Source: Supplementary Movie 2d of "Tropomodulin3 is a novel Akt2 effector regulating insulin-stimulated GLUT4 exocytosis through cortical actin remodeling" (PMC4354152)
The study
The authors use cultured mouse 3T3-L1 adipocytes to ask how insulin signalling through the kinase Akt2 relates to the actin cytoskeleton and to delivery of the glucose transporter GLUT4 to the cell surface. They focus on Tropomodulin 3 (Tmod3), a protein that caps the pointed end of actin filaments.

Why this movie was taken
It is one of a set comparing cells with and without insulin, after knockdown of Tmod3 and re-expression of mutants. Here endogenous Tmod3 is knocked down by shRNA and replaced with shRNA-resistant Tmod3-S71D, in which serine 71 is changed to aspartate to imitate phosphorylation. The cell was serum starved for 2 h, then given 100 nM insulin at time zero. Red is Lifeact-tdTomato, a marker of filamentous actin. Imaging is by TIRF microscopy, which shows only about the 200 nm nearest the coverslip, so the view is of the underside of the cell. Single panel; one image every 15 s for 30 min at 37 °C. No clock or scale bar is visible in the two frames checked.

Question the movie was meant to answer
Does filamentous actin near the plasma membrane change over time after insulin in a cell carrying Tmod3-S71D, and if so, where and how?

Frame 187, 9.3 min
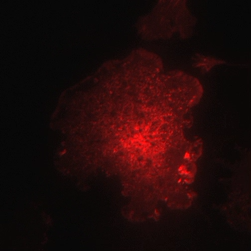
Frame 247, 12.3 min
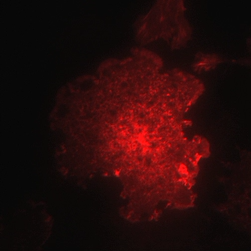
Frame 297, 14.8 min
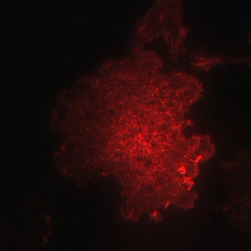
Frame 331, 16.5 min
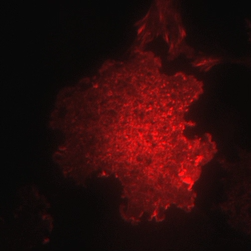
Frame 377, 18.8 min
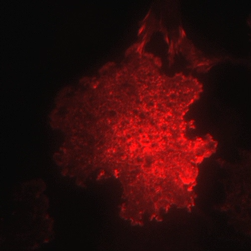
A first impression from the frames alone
A central actin node with radiating strands forms, disperses and seems to regather near the same place. The broad central network condenses to a compact focus with radiating short strands, clearest around 10–12 min, opens by 14.8 min and has no dominant node by about 16 min. A smaller group of bright short strands stands out near that place at 26.3 min and again after 29 min. Repetition at one site suggests a positional organiser rather than random fluctuation. Established: actomyosin networks can contract into aster-like nodes. Inference: myosin, a crosslinked site, or an organelle such as the microtubule-organising centre or Golgi may set the place; it might also be where vesicles arrive. The first node is clear and the later ones are faint.

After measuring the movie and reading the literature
One brief star-shaped actin focus; regathering not shown
In one insulin-treated fat cell, actin on the underside forms a star-like bright focus once, for about five minutes, but the evidence that it gathers again at a special place is no better than chance and is mixed with a whole-image brightness cycle.

Insulin thickens the actin on the underside of fat cells. In this one Tmod3-S71D cell the first reader saw actin condense into a star-like node, disperse and regather, and inferred a positional organiser. No test that could be run supports the organiser, and its decisive test, a centrosome, myosin or GLUT4 marker, is impossible in one colour.

The first node is seen once, in 1 of 1 cells of this condition. Around (141,138), from about 9.5 to 15.5 min, short strands point to a bright core. Radial strand order alone does not prove it: droplet texture in other movies, and other places in this cell, score as high. What is unusual is coincidence. The most radial and the most prominent place fall together in 3 overlapping windows of 19 here and in 0 of 95 from five other movies, a test devised after seeing the node. The local texture also differs from the opening minutes far more than at other patches (0.16 against 0.59), although a bright spot was there at frame 3.

'Condenses' is too strong. The preceding glow is clipped, and between 7 and 10 min signal falls at every radius, more around the core than in it. Flow tracking recovered a synthetic contraction but found only a marginal inward drift before 8.6 min and none later. Fast or partial movement remains possible. Dispersal overlaps a brightness jump, so focus may contribute.

Regathering is not shown. Late bright spots lie 3-5 px from the site, expected by chance at about 5-10% of positions; late radial order is at background. Texture persists at the site no better than elsewhere (0.73 against 0.75), and no late window passes the coincidence test. Visibility follows a roughly 6-min brightness cycle (r=-0.60), shared by a neighbouring cell and nearby background but hardly by the far background. An instrumental cause is inferred. The authors plot similar waves at the cell edge.

No comparable node was seen in five other movies. With a single S71D-insulin movie, no dependence on insulin or the mutant can be claimed.

Fig. 5b shows this cell with a compact bright centre at 10 min; the passages read describe only ventral thickening. Star-like cortical actin is already known in HeLa cells, the nearest case opened, and asters lasting minutes in other tissues. What remains is one unreplicated instance in an adipocyte, of unknown cause.

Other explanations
1. Myosin-driven contraction. For: strands, narrowing, weak inward drift at frames 143-173. Against: no inflow when the focus is clearest, loss at all radii. 15 s sampling and compressed video could hide fast or partial flow. Probability 0.12.

2. Fixed organiser (centrosome, Golgi, crosslinked or vesicle-delivery site). For: central position; late spots 3-5 px away, one window at chance 0.046; neurons show recurrent centrosomal actin. Against: late radial order at background, texture persistence the same as other patches, no late coincidence, no marker. Probability 0.1.

3. Illumination, contact or chance texture for the whole node. For: the movie's broad brightness peak is (148,140), about 7 px away; radial order alone is matched by droplet texture elsewhere. Against: smooth illumination cannot make radial strands or a new local texture, and the strand/brightness coincidence is absent in 95 other windows. Probability 0.13.

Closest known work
Nearest: PMC5316839 (opened in part). HeLa cortex forms vortices, stars and asters during adhesion, driven mainly by Arp2/3 rather than myosin. Same: star-like ventral actin with radial strands in an adherent cell. Differs: cell type, trigger; no insulin or Tmod3. What is left as new: one instance in an insulin-treated S71D adipocyte.

PMC6171965 (opened in part): cortical asters persist a few minutes, with myosin II cores; modelled. Same: form and lifetime. Differs: morphogenesis and simulation; contractile.

PMC6893363 (opened in part): aster-like actin at the neuronal centrosome, puncta reappearing at one location. Same: recurrence idea. Differs: neurons, marker present.

PMC5708734 (opened in part): submicron cortical actin nodes. Differs: scale.

PMC3792908 (not opened; abstract): myosin II needed for insulin-stimulated glucose uptake in 3T3-L1. PMC4914018, the authors' commentary, was unavailable.

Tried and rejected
- Radial score with a small annulus: dominated by edges and droplets. With a wide annulus away from edges: still not specific to the node across movies or times.
- Node template against shifted positions: 100th percentile in every frame, even before the node, so invalid; replaced by matched patch persistence at 55 sites.
- Contraction: control passed, no sustained inflow.
- Physical units: Fig. 5b has a 20 um bar, but movie pixel size was not calibrated, so distances stay in pixels.

